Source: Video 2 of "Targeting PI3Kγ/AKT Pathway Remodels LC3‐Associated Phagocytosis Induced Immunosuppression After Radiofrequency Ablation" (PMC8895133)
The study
The authors study liver tumours left behind after incomplete radiofrequency (heat) ablation, in mice and patients, and ask how macrophages interact with heat-damaged tumour cells and what this does to the macrophages.

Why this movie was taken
It is one of a pair of live high-content microscopy movies of mouse bone marrow-derived macrophages in culture with mouse Hepa1-6 hepatoma cells. In one movie the tumour cells had been heated to 60 °C (10 min in the study's heating protocol); in the other they were kept at 37 °C as the control. The caption does not say which condition is in this file, so this is unsure. According to the text, tumour cells are circular with bright green (GFP) fluorescence, and macrophages are irregular in shape with little or no green. The figure legend also says the tumour cells were stained with the membrane dye wheat germ agglutinin; its colour is not given. Arrowheads, if present, mark cells chosen by the authors. Single panel; observation is described as lasting 3 h; frame interval and scale are not given.

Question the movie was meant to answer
Do the macrophages take up the tumour cells in this condition during the recording, and if so, which cells and when?

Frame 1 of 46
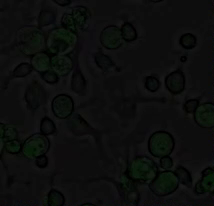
Two cell types share this dish: bone marrow-derived macrophages, whose job is to probe and clear dying cells, and Hepa1-6 hepatoma cells, the possible prey. In other work, macrophages recognise "eat-me" signals such as exposed phosphatidylserine, wrap actin-driven membrane around the target and digest it in acidifying phagosomes, while healthy cells resist with signals such as CD47. The experiment asks whether the tumour cells in this condition, heated or unheated, are taken up; GFP appearing inside a macrophage and moving with it would be the key evidence.

At the start, the tumour cells are round, GFP-bright and mostly separate from the macrophages or only touching them. Many macrophages are teardrop- or spindle-shaped, some with long thin processes, as expected of adherent, exploring cells. Several small, dim cells, probably macrophages, already abut tumour cells, but their outlines remain distinct, so this is contact, not proven uptake. Most tumour cell bodies are larger than these partners, so swallowing one whole would demand extensive membrane spreading.

Some tumour cells hold GFP evenly, while others are patchy and lumpy, possibly from damage or earlier macrophage attack. Roundness does not reveal the condition: heat-damaged cells and freshly detached, unheated ones can both be round.

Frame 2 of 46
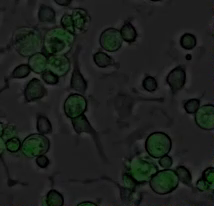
A macrophage and a tumour cell have come into close contact, the first step at which prey could be recognised. The lone round tumour cell below the upper cluster has shifted by roughly half its own diameter and now sits against the blunt end of a spindle-shaped macrophage whose long process trails away on the far side. Nearby cells did not move the same way, so stage drift is unlikely. The macrophage is probably pulling its loosely attached neighbour through adhesive contacts and actomyosin tension, though the tumour cell could simply have rolled. Its dark outline remains complete and no membrane cup is visible, so this is docking, not engulfment.

Elsewhere, macrophages change shape and position slightly while most existing contacts persist, as expected of surface probing. The whole picture brightens, so stronger GFP, including the faint signal in macrophages, cannot be read as new expression or uptake.

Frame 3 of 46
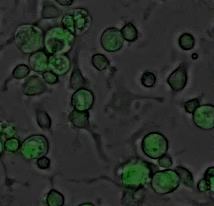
Macrophages on opposite sides of one tumour cell now both contact it, and none has visibly swallowed it. The lone tumour cell below the upper cluster keeps moving the way it had begun, by nearly another half diameter, and also rises against the broad base of the spindle-shaped macrophage above. The lower macrophage stays attached as its body broadens and shifts slightly with it, its long process still extended. Because the tumour cell moves partly away from the lower macrophage, that cell's pull cannot be the whole cause; traction by the upper macrophage, pushing by the lower one or passive rolling could each contribute. The tumour cell keeps its round outline and GFP, so this is still contact.

In the lower cluster, the ragged-edged, GFP-bright tumour cell shifts away from its neighbours, and a dim, probably macrophage, flank becomes visible beside it. The elongated GFP-containing cell formerly at its side is no longer distinct. Macrophage spreading over the tumour cell, tumour blebbing or simple overlap could all produce this, and GFP transfer cannot be claimed.

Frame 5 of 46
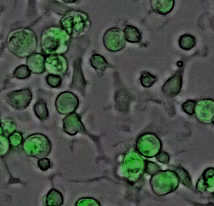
The macrophages are making and breaking contacts, and none has visibly engulfed a tumour cell. The lone tumour cell below the upper cluster reverses by more than half its diameter and separates from the spindle-shaped macrophage above, but stays attached to the lower one, which briefly lies along its flank and then draws into an angular body beneath it. The lower contact is probably the stronger adhesion, though no cup closes around the tumour cell. A broad macrophage leaves the upper cluster, so touching prey does not commit a cell to eating it.

In the lower cluster, the dim flank beside the ragged GFP-bright cell now resolves as a separate, wedge-shaped cell, probably a macrophage. This favours overlap over GFP transfer there. The ragged cell narrows and shifts against its round neighbour; blebbing, traction or altered focus could contribute.

A small particle without clear GFP now sits against the process that the teardrop macrophage sends out, possibly held there, while a flat macrophage loses its sideways process and lengthens in another direction, as in repolarisation.

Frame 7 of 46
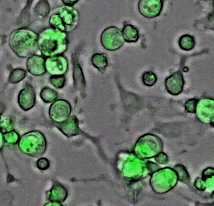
The macrophage below the lone tumour cell is spreading along its prey, extending the contact beyond a narrow dock. The tumour cell first drops beside it while the macrophage raises a thin process along one flank; that process then disappears and a sheet widens beneath the tumour cell, probably driven by branched actin. A second small macrophage now touches the tumour cell's upper side, perhaps by chance as the tumour cell moved toward it. The tumour cell stays round with a complete outline, so engulfment has not been shown.

Below the upper cluster, another small macrophage flattens against a GFP-bright tumour cell, broadening their interface, while a neighbour detaches from the same cluster. Contact strength evidently varies between partners.

The teardrop macrophage's process extends well past the particle, which shifts from one side of the process to the other, so the particle is at most tethered there, not taken in. Overall brightening again makes GFP gain in macrophages unreliable evidence of uptake.

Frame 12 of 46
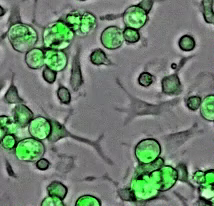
Macrophages are carrying or pushing loosely attached tumour cells into new contacts, but none is visibly swallowed. The lone tumour cell and the macrophage beneath it move together toward the left-hand cluster, where a second macrophage also meets the tumour cell. The first macrophage's body swings from beneath its prey to one flank while its long process stays extended and forks at the tip. Adhesion and actomyosin forces probably move the pair, though rolling could contribute. The broad contact has not become a closing cup, and the tumour outline remains complete.

A second tumour cell arrives from above with a macrophage on its far side, so the small macrophage it meets now touches two tumour cells.

The macrophage that had flattened against the upper cluster rounds up and leaves, and its neighbour takes its place; that broadened interface was therefore not early engulfment. In the lower cluster, the ragged GFP-bright cell presses against its round neighbour until their boundary is unclear, which overlap could explain without fusion or uptake.

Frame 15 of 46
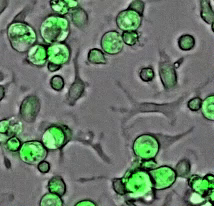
The macrophage attached to the lone tumour cell is now wrapping part of it, the strongest candidate so far for early engulfment. It first draws in against one flank, then an arc resembling its edge crosses the tumour cell's face, and finally its body forms a crescent around the top and far side, with a thin sheet beyond. Actin-driven spreading probably produces this, while the long process becomes faint and beaded near the body, suggesting cell mass is being pulled toward the prey. The tumour cell remains round and GFP-bright with one side uncovered, so the arc could still be a macrophage lying over or under it. The second macrophage on this tumour cell rounds up, detaches and flattens nearby, so commitment differs even on the same prey.

In the lower cluster, the ragged cell and its neighbour regain a clear boundary, supporting overlap over fusion. The flat macrophage beside that cluster now reaches the upper tumour cell, a new contact without a visible cup.

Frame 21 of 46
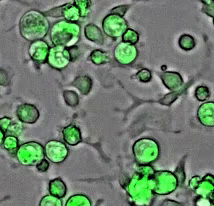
The strongest engulfment candidate has reversed: the macrophage that appeared to wrap the lone tumour cell lets go of most of it, and its prey remains whole, round and GFP-bright. The macrophage first slides to one flank and sends a new long process away from the tumour cell, then withdraws it and contracts into an angular body at the tumour cell's edge, still tethered to its older forked process on the other side. The crescent I called possible early engulfment was therefore a stalled cup or simple overlap. As it compacts, the macrophage's GFP roughly doubles relative to an untouched small cell; greater thickness and focus could explain this, so nibbling of the prey (trogocytosis) remains only a guess.

Elsewhere, macrophages are repolarising. The spindle-shaped macrophage below the upper cluster loses its trailing process as its body rounds, probably through myosin-driven retraction, while a small rounded macrophage moves over and flattens against it. The widely stretched macrophage gathers its body toward the particle-associated cell, leaving a long tail. The particle drifts along with that cell but stays outside it, as a tethered particle would. In the upper cluster, a small macrophage moves from beneath one tumour cell to its side without visible uptake.

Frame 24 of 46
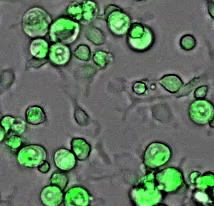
Macrophages keep trading adhesion for movement, and none has completed uptake of a tumour cell. The small macrophage between the two right-hand tumour cells of the upper cluster now overlaps the lower one. The macrophage's own outline remains visible, and the tumour cell is far larger and gains a heavy dark rim suggesting a change in height, so climbing over it or being overlain is likelier than engulfment.

The lone tumour cell leaves its left-hand neighbour together with its attached macrophage, which smooths and loses its connection to the old forked process. That process stays behind on the dish as a faint, cell-free trace, probably a retraction fibre.

In the lower cluster, the upper tumour cell becomes egg-shaped toward the ragged GFP-bright mass, probably through adhesive tension, while the spindle-shaped macrophage nearby fades, perhaps flattening beneath the adjacent tumour cell.

Of the central macrophage pair, one elongates and migrates away, trailing a long tail, while the other spreads thinly near a ragged small GFP-bright cell.

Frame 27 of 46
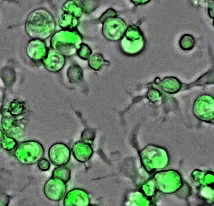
Macrophages continue to exchange partners without visible uptake. The small macrophage on the right-hand tumour cell of the upper cluster first moves to its edge and dims, then overlaps it again and brightens. That reversible GFP gain, inside a persistent macrophage outline, supports optical overlap over swallowed or transferred tumour material.

The GFP-bright macrophage attached to the lone tumour cell separates from it, ending another long contact without engulfment, while the tumour cell stays in contact with a different macrophage below. The migrating central macrophage then shortens and docks against the detached GFP-bright macrophage, leaving a beaded tail behind, probably a retraction fibre.

Below the upper cluster, a small macrophage draws out, then rounds up between a large tumour cell and the formerly ragged GFP-bright cell, which smooths except for one persistent bud. The thinly spread macrophage nearby gathers into a compact body, probably by actomyosin contraction.

The solitary cell above the left cluster, probably the macrophage that earlier let go of the lone tumour cell, has rounded up and now develops a fuzzy, ragged margin, shrinks and moves onto its neighbours. Ruffling would fit this, but blebbing of a damaged macrophage cannot be excluded.

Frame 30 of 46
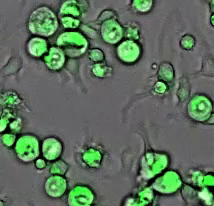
A macrophage is probably spreading over the GFP-bright cell it had docked against, making this pair the new engulfment candidate. Its body narrows to a spike and then loses its separate outline, while the GFP-bright cell gains a ragged edge and a fringe of fine projections nearly all round. Actin-driven wrapping would fit, but so would the macrophage flattening beneath its partner, or the partner itself ruffling or blebbing. The partner is the macrophage that had earlier embraced the lone tumour cell, so this is not tumour-cell uptake. GFP also rises in isolated small cells as focus shifts, so it cannot settle the question.

The small macrophage on the right-hand tumour cell of the upper cluster moves off it, leaving the tumour cell round and whole, which confirms overlap. Below that cluster, another macrophage elongates and slips partly beneath the tumour cells.

The particle-associated cell moves, and its particle moves with it, staying at or just off its flank. That suggests a tether or surface adhesion, though the particle is still outside the cell. In the lower cluster, the upper tumour cell's GFP becomes lobed as the adjoining macrophage process thins, perhaps through deformation or an overlying macrophage.

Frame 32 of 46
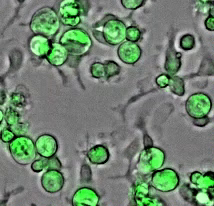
The engulfment candidate has reversed again. The GFP-bright cell below centre loses its ragged fringe and becomes smooth and round, as a dim flank emerges beneath it and then separates as an elongated macrophage with its own outline. The macrophage had probably crawled under or over its partner without swallowing it. GFP dims in this and other cells, including an isolated one, as focus changes, so it is no evidence of digestion.

In the left cluster, the ragged upper cell throws out a burst of small round beads, then carries a thin-walled blister. This favours blebbing of a dying cell over ruffling. Because this cell had earlier spread, tapered and crawled like a macrophage, it is probably a macrophage that is dying here, not a tumour cell; no neighbour is seen taking up the beads.

Below that cluster, a small round GFP-containing cell becomes joined to the angular macrophage until their boundary is unclear. It is small enough to be swallowed, but it still protrudes, so adhesion or overlap remains possible.

In the lower cluster, the egg-shaped tumour cell rounds up, consistent with released adhesive tension.

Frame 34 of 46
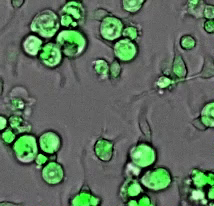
The macrophages keep reshaping against tumour cells, and the latest uptake candidate has failed. Below the left cluster, the small GFP-bright cell regains a sharp outline and stays exposed while the angular macrophage recedes between its neighbours, so their blurred boundary was adhesion or overlap.

Near the bottom edge, the elongated macrophage docks on a tumour cell and then mostly disappears against it, leaving a long process as the tumour cell's GFP becomes lobed. It may be spreading over or under its prey, but closure is not visible. The macrophage above the lower cluster lengthens into a thin sheet with a broad, fringed base, while its tumour partner stays round.

The blister on the ragged left-hand cell persists and enlarges, strengthening the case for membrane damage. The central GFP-bright cell turns angular with fine projections, as expected of a macrophage. To its upper right, a straight process now links a macrophage to a small GFP-bright cell, probably under tension. The particle that has ridden beside the macrophage there is last seen on that macrophage's shoulder and then is no longer visible; it may have been taken up, drifted away or left focus. GFP brightens widely with a focus shift, so it does not show transfer.

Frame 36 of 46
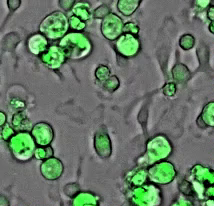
The macrophages are again pulling on and repositioning around tumour cells, and the bottom-edge engulfment candidate has failed. Its macrophage emerges as a rounded, dim body on the tumour cell's shoulder, while the prey's GFP loses its lobed look and stays whole, so the lobing came from overlap.

Above the lower cluster, the macrophage loses its fringed base and draws into a spindle joined to the tumour cell by a narrow neck. That tumour cell moves sideways and tapers toward the pale material beside it, probably because adhesions at both places deform it.

The central GFP-containing cell elongates and extends a thin sheet at one end, polarising like the migrating macrophage it was earlier. Its GFP is falling from the high level it had while compact, so it shows no steady gain from swallowed tumour material.

Below the left cluster, the angular macrophage widens against the small GFP-bright cell until they nearly share one outline, a renewed candidate that still lacks visible closure.

To the upper right, the small GFP-bright cell turns compact while the straight process still runs past it to a macrophage farther out, so that connection has held.

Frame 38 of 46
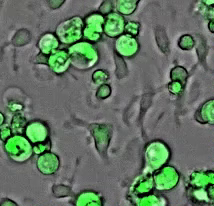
The central GFP-containing cell is now behaving like a migrating macrophage. It sends out a long, knob-ended process, then the process thins while the body spreads into a broad front with a tapering rear, probably through actin-driven protrusion. Its GFP drops to about the level of an untouched small cell as it flattens, which suggests that its earlier brightness came largely from compact shape and focus, with no lasting tumour-derived signal.

Below the left cluster, the small GFP-bright cell first looks round inside the outline it shares with the angular macrophage, then lobed and compressed between two large tumour cells. Early uptake is possible, but squeezing or overlap explains this equally well.

The left part of the upper cluster moves as a unit and closes the gap to its right-hand neighbours, exposing an angular macrophage at its edge. Another macrophage slides out from beneath the right-hand tumour cell, which stays whole. Adhesion and crawling macrophages may be moving the group.

Farther right, a macrophage rounds up as a small GFP-bright cell tucks against it; their outlines remain distinct, so this is docking.

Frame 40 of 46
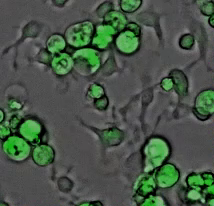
The macrophages are still migrating and swapping partners, with no proven uptake. In the upper cluster, the macrophage that slid from beneath the right-hand tumour cell crosses the gap, rounds up midway, then spreads as a triangle against the large tumour cell with uneven GFP. It probably released one set of adhesions and built another; both tumour cells stay whole.

Below the left cluster, the small GFP-bright cell shrinks to fragments in the narrowing gap between two large tumour cells, while the angular macrophage is only a dim flank. Uptake or breakup is possible, but burial beneath its neighbours is not excluded.

At the right edge, a macrophage becomes a thin crescent along a tumour cell, an early cup or simple flattening.

The central GFP-containing macrophage loses its rear taper and rounds, keeping one process, so its polarity is being reset. To its upper right, the long process still reaches the small GFP-bright cell, now displaced to the side of its elongating partner. The bottom macrophage detaches and rounds up.

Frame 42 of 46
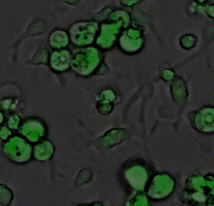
The macrophages are still sliding over and around whole tumour cells, and two recent uptake candidates weaken. At the right edge, the crescent-shaped macrophage first overlaps its tumour cell, then appears as a pointed flank on another side while the tumour cell stays round. This looks like crawling along the surface rather than a cup closing.

Below the left cluster, a smooth, bright disc now lies within the outline of a large tumour cell, where I saw fragments. That large cell is the lone tumour cell followed from the start, still round and whole. The disc is probably the small GFP-bright cell lying over or under it, so breakup is now less likely, though internalisation cannot be excluded.

In the upper cluster, the triangular macrophage contracts and then slips partly beneath the large tumour cell, leaving one corner exposed. The central GFP-containing macrophage loses its long process and becomes a smooth spindle, repolarising again.

In the lower cluster, the tapered tumour cell abruptly shifts by slightly more than its own diameter within one frame while still narrowing toward its neighbour, perhaps after an adhesion released. The whole image darkens, so dimmer GFP is not evidence of digestion.

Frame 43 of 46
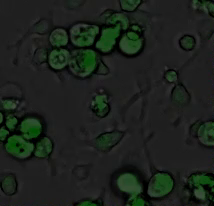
A rounded macrophage-like cell and the small GFP-bright cell docked on it, just below the upper cluster, now almost share one lumpy outline, making them a new uptake candidate. GFP reaches into the formerly dim partner and the boundary between them blurs. Actin-driven wrapping could do this, but so could overlap or ruffling, and no closed cup or phagosome is visible. The apparent prey may not be tumour at all: early on it was a small, dim, irregular cell with a thin process, so this could be one macrophage against another.

At the right edge, the macrophage broadens into a flank with its own outline beside an intact tumour cell, further supporting external crawling. On the upper cluster's right-hand tumour cell, a small round cell overlaps its edge; GFP is brightest in the lens where the outlines cross, as expected of stacked cells.

To the upper right, the elongated macrophage becomes a teardrop pointing at its small GFP-bright partner, probably under adhesive tension. In the lower cluster, the tapered tumour cell moves away from its right-hand neighbour, which a thin, probably macrophage, process now visibly reaches.

The disc below the left cluster's large tumour cell outline blurs, leaving internalisation unresolved. Overall dimming rules out reading GFP loss as digestion.

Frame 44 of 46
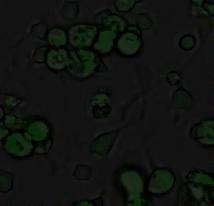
The latest uptake candidate is failing: the docked pair below the upper cluster resolves again into a smooth GFP-bright cap and a dark, granular body with a sharp border between them. The GFP that seemed to reach into the partner was therefore probably overlap or ruffling, not a phagosome. On the upper cluster's right-hand tumour cell, the small round cell slips back to a crescent at the edge and the bright lens fades, leaving the tumour cell round and whole.

In the left cluster, a small GFP-containing wedge now sits between the two large tumour cells where the disc had overlapped one of them. If this is the same cell, it was squeezed rather than internalised. The tumour cell to its lower right becomes cleft and dimmer on one side, perhaps from a macrophage lying across it. The thin-walled blister on the ragged cell above can no longer be made out, but equally faint macrophage processes fade from view too, so its collapse cannot be claimed.

The central macrophage sharpens into a teardrop, repolarising. Further overall dimming again prevents reading GFP loss as digestion.

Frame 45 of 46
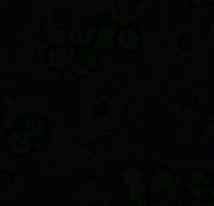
The macrophages keep crawling and reshaping to the end, and the tumour cells that can be followed remain outside them. The central macrophage broadens and extends a thin process from its blunt side while keeping its opposite tip, probably through new actin protrusion. To the upper right, the small GFP-bright cell rounds and moves away from its teardrop partner; the partner loses its point toward it and stretches the other way, consistent with released adhesion and repolarisation. Beside the upper cluster, the lower left-hand macrophage draws into a compact body, probably by actomyosin contraction.

The crescent on the right-hand tumour cell of the upper cluster is no longer distinct, but that tumour cell stays round and whole. At the right edge, an angular macrophage now stands apart, although its tumour partner cannot be followed. The docked pair still shows a dark body below a separate, ragged cap, so uptake remains unsupported.

The picture is nearly black and its colour breaks into blocks, so GFP loss or transfer cannot be judged.

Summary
Macrophages probe possible prey by adhering, spreading and, if recognition signals suffice, closing an actin-driven cup. Here they repeatedly reached contact and sometimes partial spreading, then let go. At about 4 minutes per frame, if 46 frames span the stated 3 h, contacts formed from the start. The lone tumour cell gained macrophages on both sides by frame 3. One spread along it (frame 7), moved with it to the left cluster (frame 12) and formed a crescent around it (frame 15), but had drawn back by frame 21 and separated by frame 27. The same tumour cell can be followed, round and whole, to frame 44. Elsewhere, macrophages slid over or under tumour cells, re-emerged and changed partners. Apparent engulfments around frames 30–36 and 43 came apart within a few frames, and two of them (frame 30 and frame 43) probably involved one macrophage against another. The macrophage that had embraced the lone cell was GFP-bright and fringed at frame 30, then spread and migrated by frame 38. A second macrophage that had touched the same tumour cell rounded up (frame 24), shed beads (frame 31) and ballooned (from frame 32). Most trackable tumour cells stayed round.

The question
I saw no macrophage take up a whole tumour cell, so the movie answers the question partly. The best evidence is reversal: the lone tumour cell survives its closest embrace (frames 15–27), and the bottom-edge prey re-emerges (frames 34–36). The small GFP-bright cell below the left cluster (frames 36–44) is unresolved, and uptake of fragments or nibbling cannot be excluded. A single focal plane, stacked cells, changing focus and a fade to black at the end limit the reading. Scarce uptake does not reveal the condition, but tumour-cell shape offers a hint. In the companion movie a round GFP-bright cell flattens into a broad polygon, as a living adherent cell does, whereas here the lone tumour cell and most others stay round. This favours the heated condition for this file, with moderate confidence.

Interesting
1. Two small round cells, one below the left cluster and one to the upper right, start as dim as macrophages and end about as GFP-bright as tumour cells. Their GFP rises roughly 2.5- to 4-fold relative to an isolated, untouched cell. By contrast, the macrophage that embraced the lone tumour cell brightened only while compact (frames 21–32) and then fell back to the untouched cell's level, so it gives no support for lasting transfer. Nibbling (trogocytosis), which macrophages can perform on live target cells (PMC11838726), could feed the small cells, but focus, light from neighbours and autofluorescence of dying cells are rivals. Confidence is moderate for the gain, low for its cause. Confocal imaging with a macrophage-specific label, a membrane-labelled tumour line and cytochalasin D would test it.

2. Macrophages and tumour cells travel as pairs or groups (frames 7–12, 36–38), tumour cells taper while attached, and one jumps by slightly more than its own diameter in a single frame (41–42). Macrophage traction may rearrange tumour cells without eating them. Confidence is moderate for shared movement, low for its cause. Traction-force microscopy, integrin blocking and tumour cells cultured alone would test it.

3. The cell that dies most clearly is probably a macrophage, not a tumour cell: it spread and tapered to a tail (frames 15–23) before it rounded, beaded and blistered, and no neighbour visibly cleared it. Contact with tumour cells or their debris could be harmful to macrophages, or this cell may have been failing anyway. Confidence is moderate for identity, low for cause. A macrophage label with Annexin V and a viability dye, compared with macrophages alone, would separate these.

